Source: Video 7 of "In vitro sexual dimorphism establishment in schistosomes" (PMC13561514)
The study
The authors grow the human blood fluke Schistosoma mansoni (NMRI strain) in culture from mechanically transformed cercariae, comparing medium with foetal bovine serum or human serum, with human red blood cells added from day 13. They follow the worms' growth, feeding, cell proliferation and sexual development.

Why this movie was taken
It belongs to a test in which worms grown in culture were placed with opposite-sex adults that had developed in mice. Here the female came from an infected mouse (collected at day 42 or 47; the text gives both) and the male developed in culture. Worms shared wells at one female to two males, in medium with 20% human serum, at 37 °C. Single view, apparently unstained transmitted light (the matching stills are called bright-field); no fluorescent marker. The paper describes dark pigment in the gut as hemozoin, left from digested haemoglobin. No label says which worm is which. No clock or scale bar is visible; frame interval, scale and time in co-culture are not stated for this movie. About half the frames are duplicates.

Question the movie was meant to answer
How do a culture-grown male and a mouse-grown female behave towards each other when kept together?

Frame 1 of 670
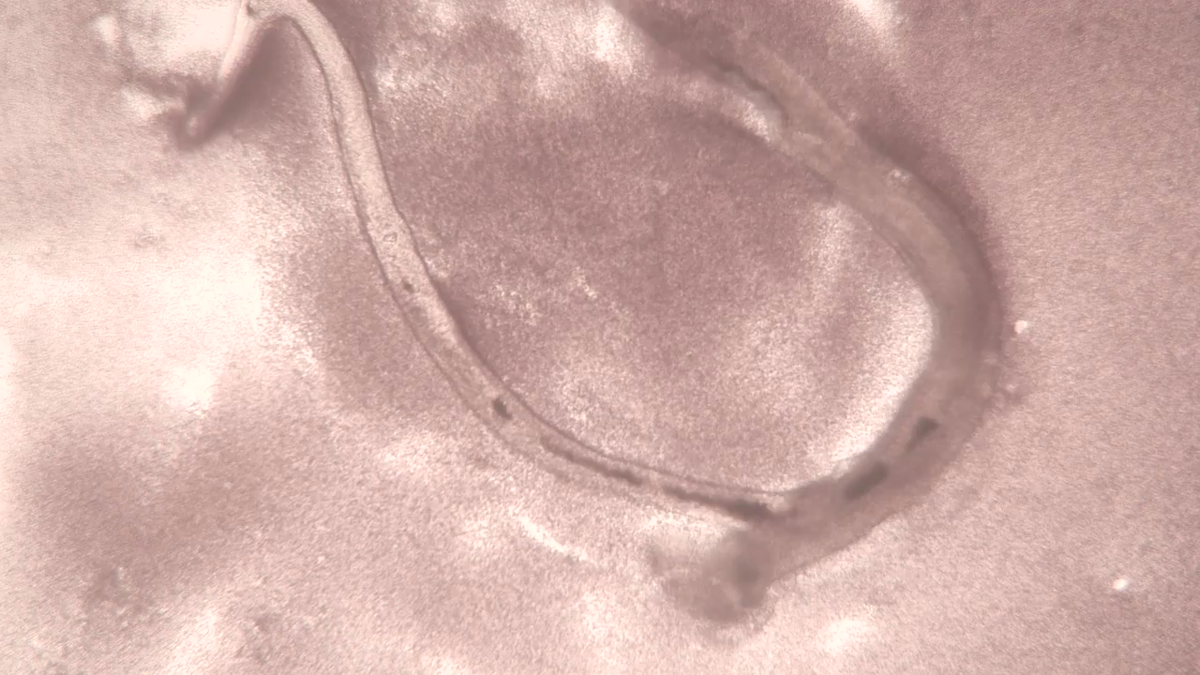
A pair of adult *Schistosoma mansoni* is already in close contact. In schistosomes generally, the muscular male rolls his body edges ventrally into a gynaecophoric canal that holds the slender female; his suckers and musculature provide grip, and continued pairing sustains her reproductive maturity, partly through a male-derived dipeptide signal. Both sexes digest blood in a blind-ended gut and leave hemozoin behind. The experiment asks whether a male that never lived in a host can still recognise and hold a female matured in a mouse.

No label identifies the sexes, but the thick, curved worm is probably the cultured male and the thread-like one the mouse-grown female. The slender worm's body meets the thick worm just behind a blurred, flared end that is probably the male's sucker-bearing anterior. Hemozoin forms a broken dark line along the slender worm's gut up to this junction, and further dark clumps lie in line with it within the thick worm's outline. Those clumps could be the female's gut seen through the male, which would mean she is partly inside the canal, or pigment in his own gut. Most of her visible length remains free. One frame cannot separate true embrace from overlap; coordinated movement would help.

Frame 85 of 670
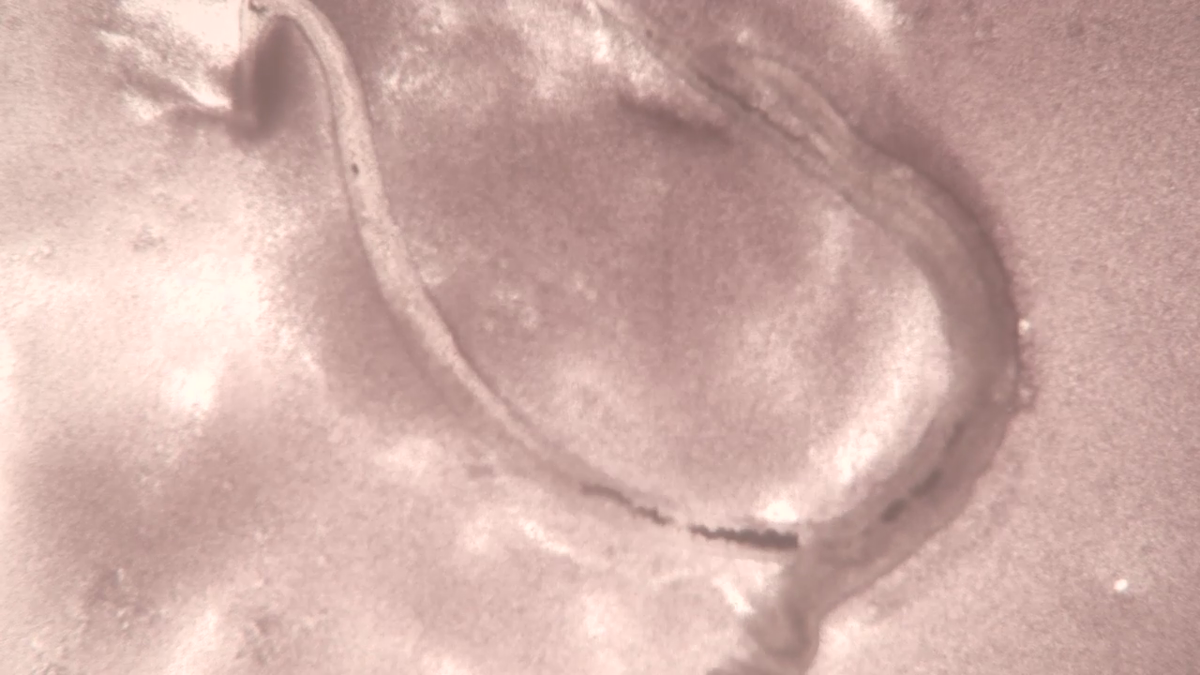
The female is probably threaded through the male's gynaecophoric canal, which makes true embrace more likely than simple overlap. The nearer hemozoin clump within the thick worm's outline moved to the junction and merged with the slender worm's gut line, as expected if both lie in one gut. At the thick worm's other end, a slender strand swings away from his blunt, pale tail midway through the interval, opening a clear gap, then returns to lie beside it and shows a dark line. Two separate bodies therefore lie there, and the strand is probably more of the female leaving the hind end of his canal.

Her gut contents are being redistributed as well. Pigment on both sides converges on the junction, while a small speck farther along her free body moves the opposite way and that stretch looks thinner. Simple sliding of the whole female cannot explain this; local lengthening and shortening by body-wall muscle, with gut contractions, probably can.

The male's presumed anterior swings outward and extends while contact persists, so he is actively moving.

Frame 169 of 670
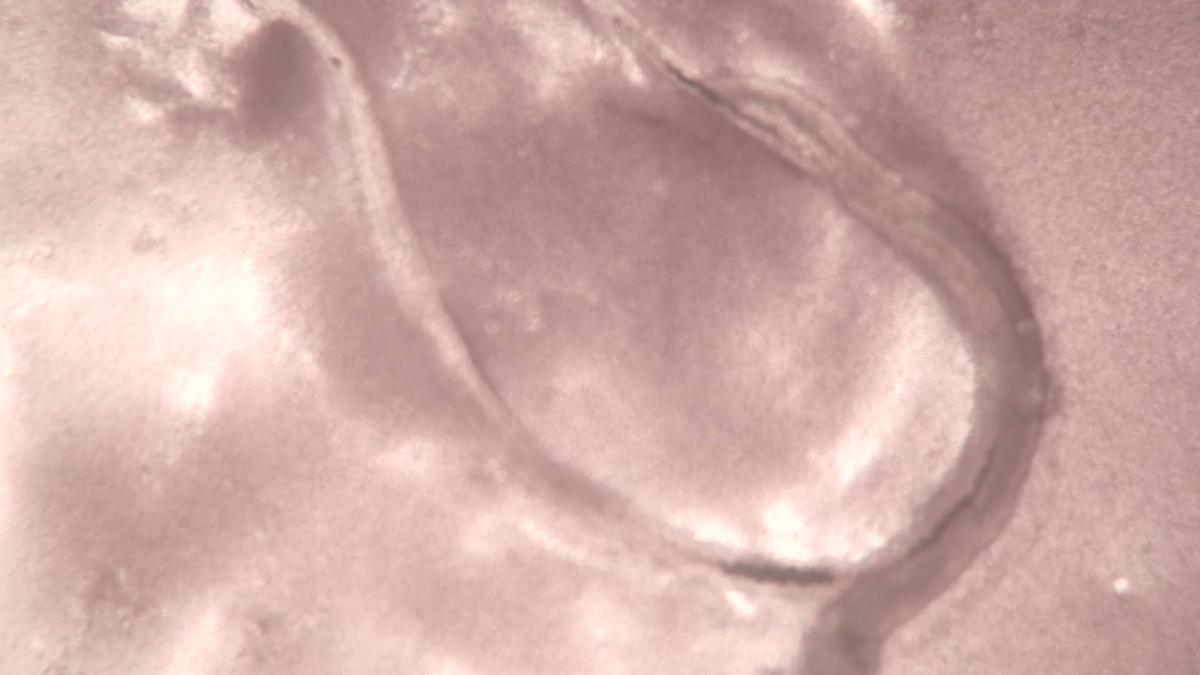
The female's gut contents are being packed in one place and drawn out in another, while the male keeps his hold. Early in the interval, the trailing hemozoin just outside the canal gathers into a short plug, which then stays at the junction as the junction shifts. Within the male's outline, two clumps spread into one thin streak. Local gut contractions and body-wall muscle probably drive both changes. The speck on her free body keeps travelling steadily away from the junction, and the gut between is left with little visible pigment, so she is still not simply sliding through as one piece.

A clearer pigmented line now runs along the strand at the male's far end, which strengthens the threaded-female reading, although sharper focus may contribute and his own gut could still supply the inner streak.

The male's arc bulges outward, most abruptly late in the interval, and his presumed anterior shifts without releasing her. This suggests grip is maintained during active bending.

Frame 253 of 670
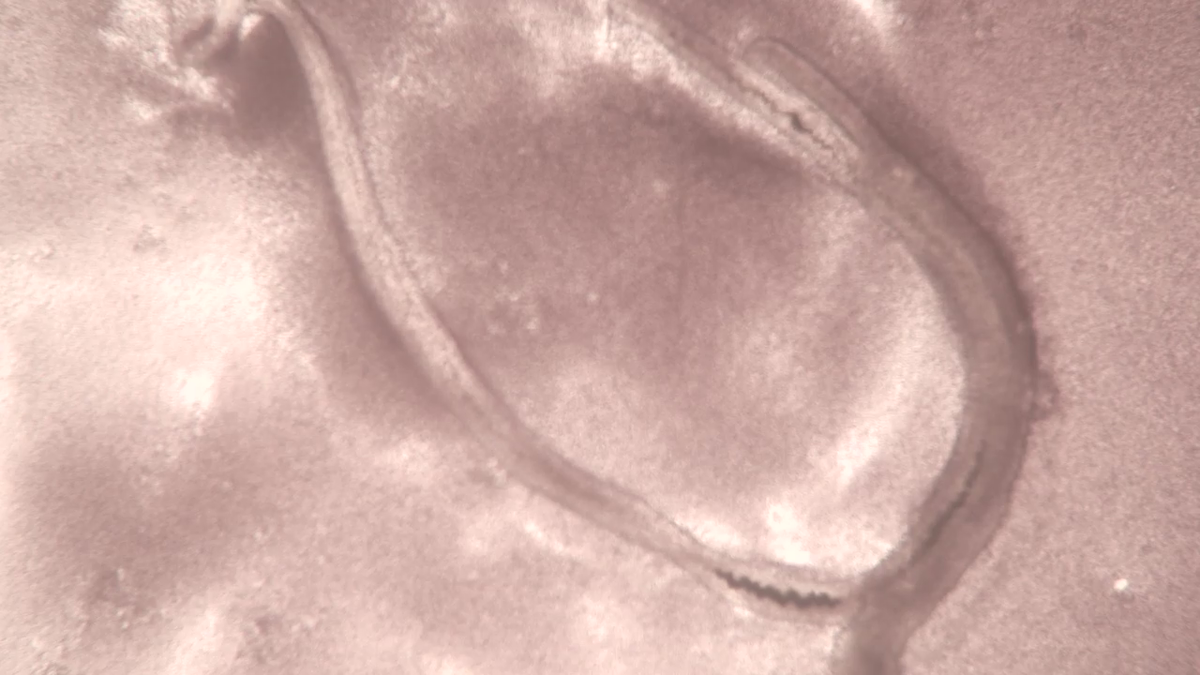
The female is probably thickening along her free body while the male keeps hold of her. This stretch broadens visibly midway through the interval, and the last pigment speck moves farther from the junction and is lost from view. A hooked stretch then appears at her far end, so she is probably bending there. The hemozoin plug outside the canal stays in place but changes from smooth to tightly scalloped, becoming slightly longer and thinner as it does so. Local narrowing of the gut by its own wall muscle would fit this better than folding of a shortened gut, although sharper focus may exaggerate the scallops.

At the male's other end, the strand again swings away from his blunt tail, leaving a pale gap, and then swings back. Its pigment line fades and reappears as a short, kinked clump closer to him. Gut contraction or retraction could explain the clump, but focus also shifts here. The strand moves while the tail beside it does much less, which strengthens the threaded-female reading. His arc and inner streak change little, consistent with a steady hold while she does most of the moving.

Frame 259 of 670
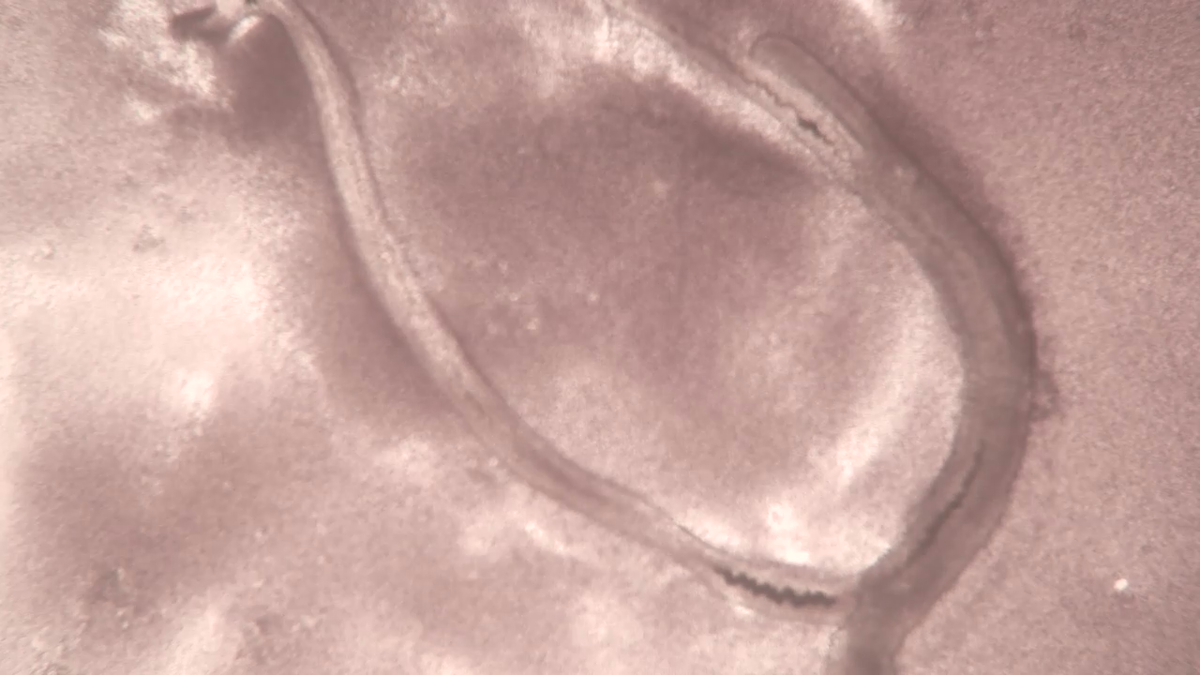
The pair holds almost still over these few frames, and the small changes that do occur are in the female. Her hooked far end shifts while the free body between it and the junction barely moves. Local contraction of body-wall muscle probably bends that end without pulling on the stretch nearest the male.

In the strand beside the male's tail, the hemozoin clump edges slightly toward him and a wavy pigment line becomes clearer on the side away from him. A small gut contraction could spread the contents this way, but the change is slight enough that tilt or focus could account for part of it. The scalloped plug outside the canal and the streak within the male's outline keep their places, so her gut is not moving as one piece.

The male's arc and the junction do not visibly change, which fits a quiet, sustained hold, although so short an interval cannot test how firm it is.

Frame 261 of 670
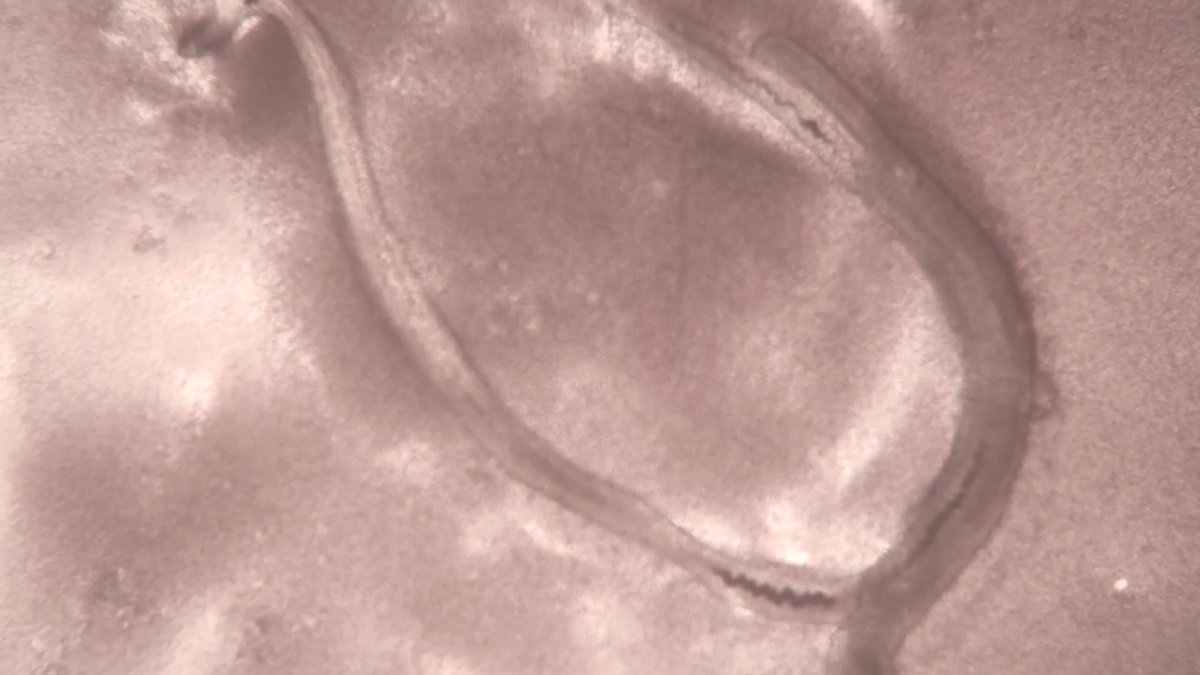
The pair stays essentially at rest, with the male's hold unchanged: his arc, his tail beside the emerging strand and the junction with the female all keep their places. Along her free body, the outline and width hold steady, so the earlier shortening is not visibly continuing over this very brief step.

The one clear movement is again at the female's hooked far end, whose dark tip shifts slightly inward while the neighbouring stretch stays put. This fits local bending by her body-wall muscle, probably small exploratory movement, though that end is too blurred to identify as head or tail. The hemozoin in the strand beside the male's tail looks slightly more drawn out toward him, perhaps from a weak gut contraction, but the change is near the limit of what focus could produce. The scalloped plug outside the canal stays in place, giving no sign that she is sliding through his grip.

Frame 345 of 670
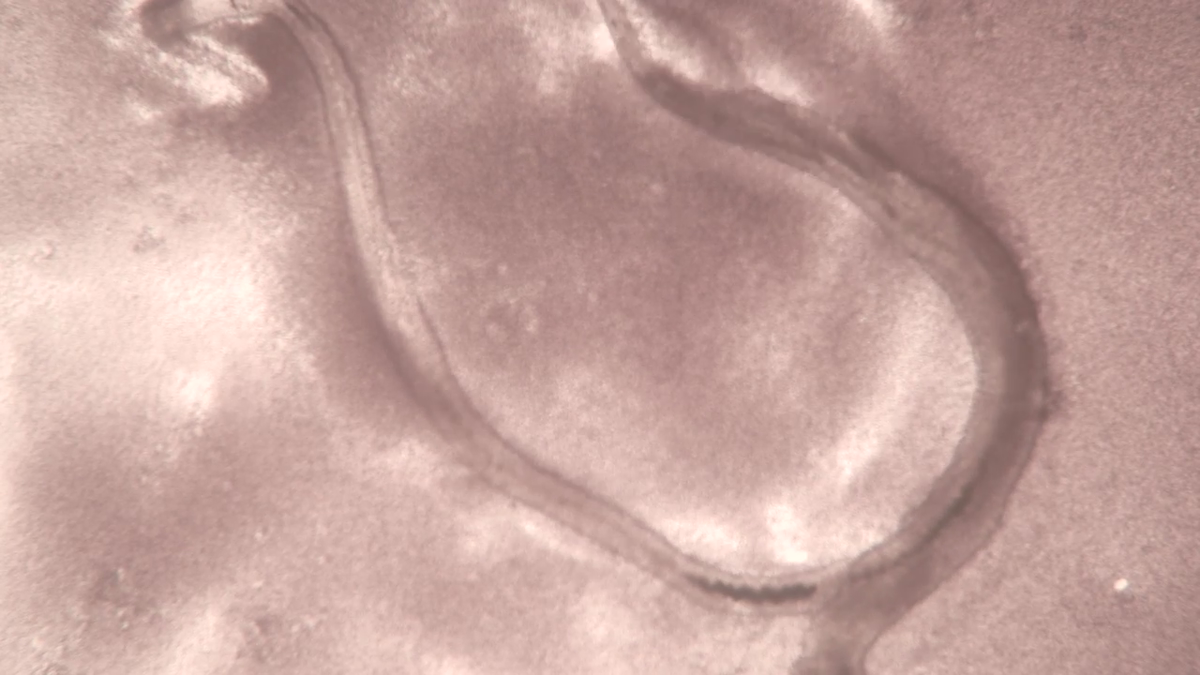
The male is probably re-wrapping his hind body around the female, extending his hold along her. At first his tail lies beside her emerging strand while her pigment clump thins into a line and draws toward him. Then his rear swings abruptly inward over the strand, broad and marked by lengthwise folds. It then becomes narrower and darker, and only a thin thread, probably the female, leaves beyond it. Body-wall muscle probably bends the tail and folds its edges around her, though it could simply be lying across her. The earlier picture of a still male with an active female no longer holds.

After the swing, the scallops of the hemozoin plug soften and it lines up with the streak inside the male. The plug keeps its length, so her body is probably not being stretched there; relaxation of the gut wall is likelier, though softer focus may contribute. His presumed anterior shifts slightly, but the junction holds. Her hooked far end keeps bending on its own.

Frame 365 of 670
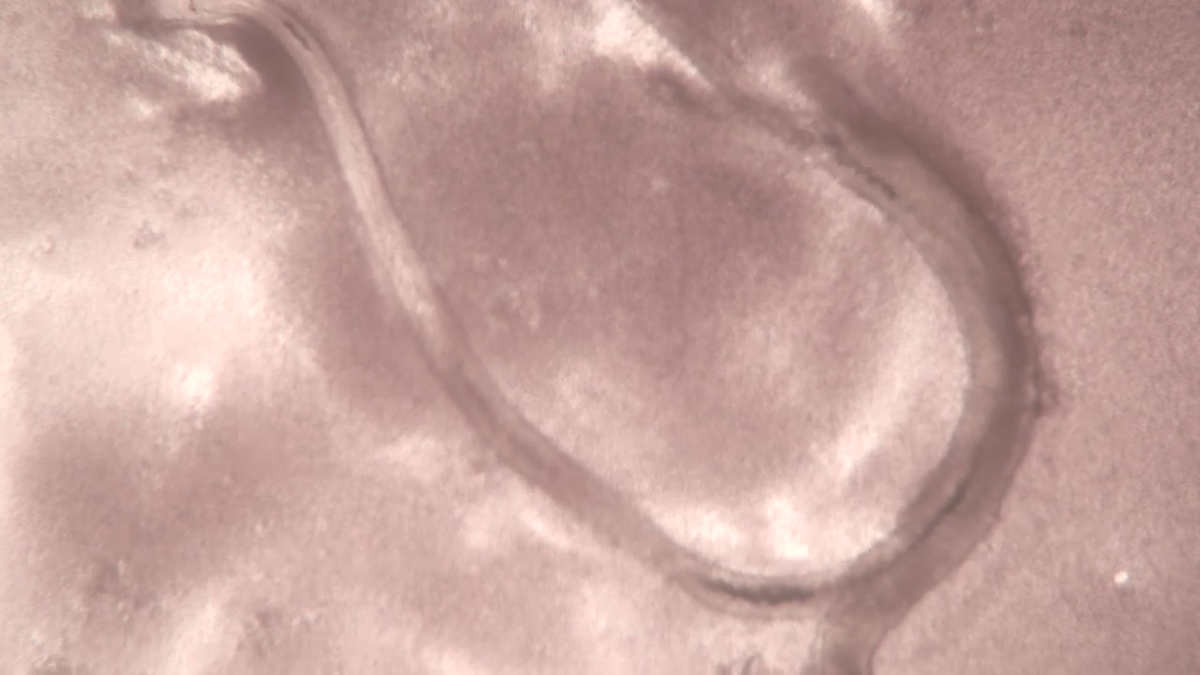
The male lifts his hind body off the female again, so the earlier "re-wrapping" was brief at most and may only have been his tail lying across her. His tail stays over her strand for most of the interval, then swings outward abruptly near the end, leaving the strand along the inner side of his arc. Body-wall muscle probably drives the swing. The junction near his presumed anterior holds throughout, so he repositions one end without letting go at the other.

Before the tail lifts, hemozoin appears as a small clump where the female emerges and lengthens into a kinked line. Uncovering by the tail therefore cannot explain all of it; her gut is probably moving contents into this stretch, though tilt could contribute. Once exposed, this line runs in the strand, which supports it being her gut.

Her free body straightens, while her far end reaches outward and partly draws back, consistent with continued independent bending. The plug outside the canal stays put.

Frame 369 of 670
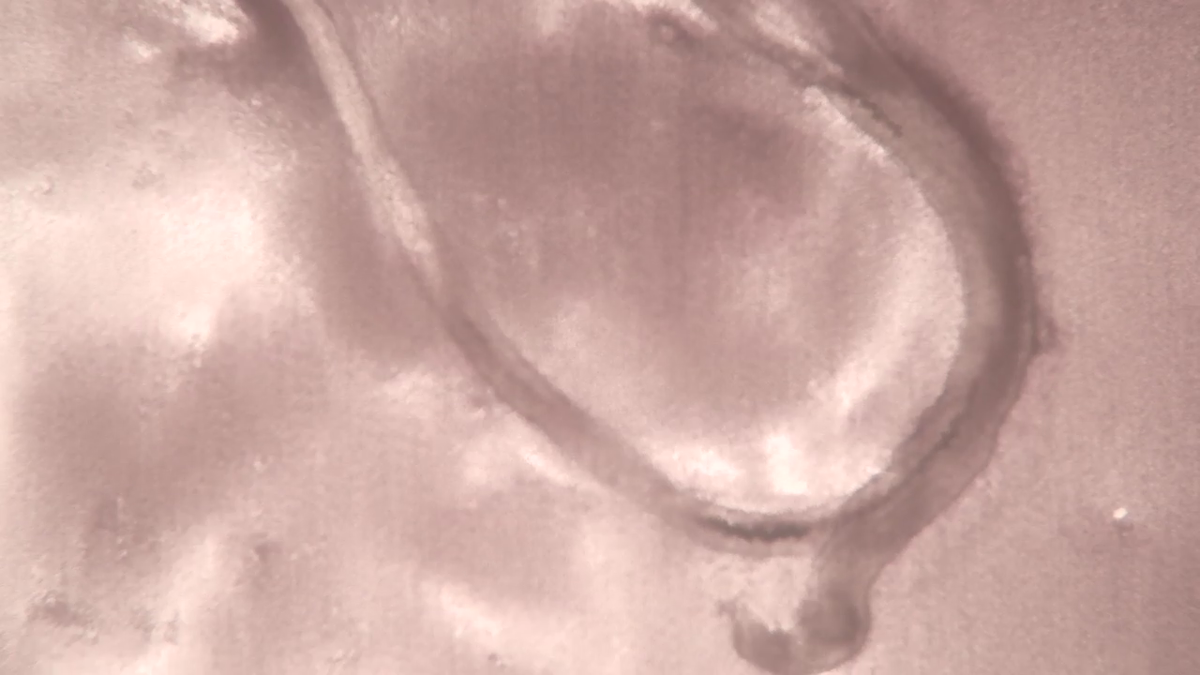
The male's front end comes into view as the field shifts, which strengthens the sex assignments and shows how he is holding the female. His narrow neck leads to a rounded swelling and a cup-like tip curled back toward her. These are probably his ventral and oral suckers, though they are too blurred to be certain. Neither visibly touches her: a gap separates the cup from her free body, while she still enters his body behind the neck. At this moment, then, the canal's muscular folds probably provide the grip, leaving his head free to move.

The hold itself is steady, since his arc, the junction and her hemozoin plug shift together with the background. Within this stable embrace, the plug's edge becomes scalloped again and the pigment streak inside the male thins and turns slightly wavy. A small contraction of her gut wall could explain both, reversing the earlier softening, though focus may contribute.

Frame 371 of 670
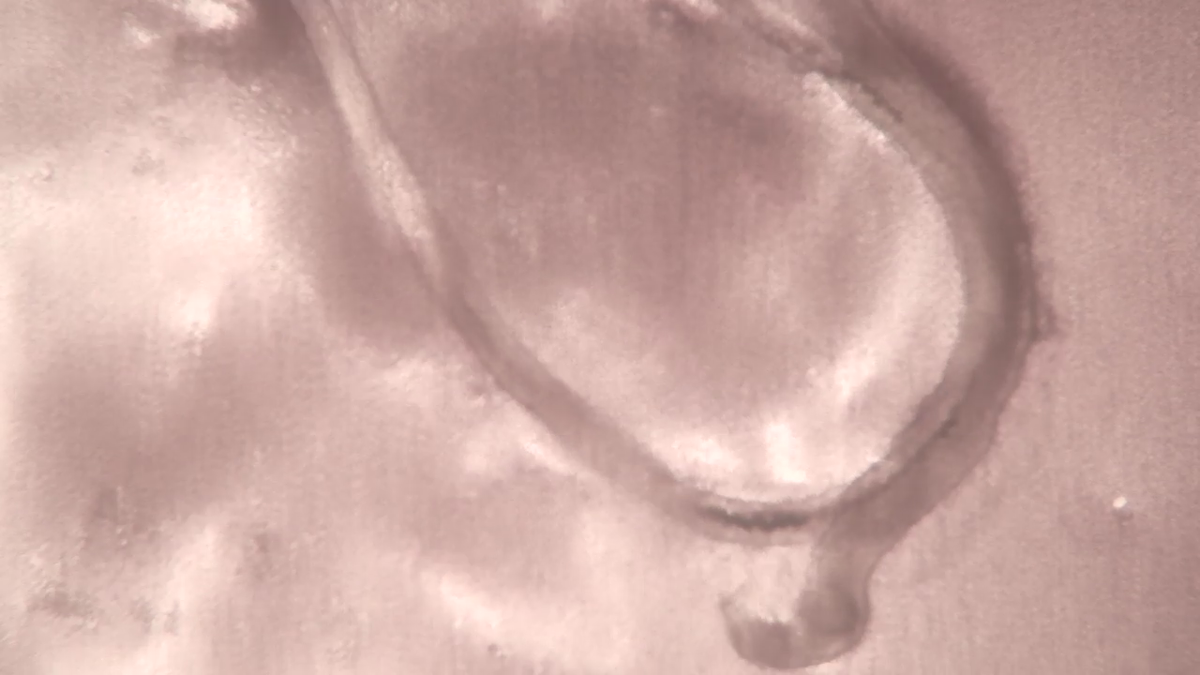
The pair stays in a quiet embrace, and the only part that may be active is the male's head. His arc, the junction and the female's free body move together with the background, so neither worm is sliding against the other. The hemozoin plug just outside the canal keeps its length and scalloped edge, so her gut shows no new contraction over this very brief step.

The male's cup-like tip, probably his oral sucker, stays curled toward the female, but its rim and pale hollow are now easier to make out beside the rounded swelling behind it. A slight flexing or opening by the muscles of his head could explain this, though a small tilt or change of focus would look the same. The cup still does not visibly touch her, which fits the earlier idea that the folds of his body, rather than this sucker, hold her at this moment.

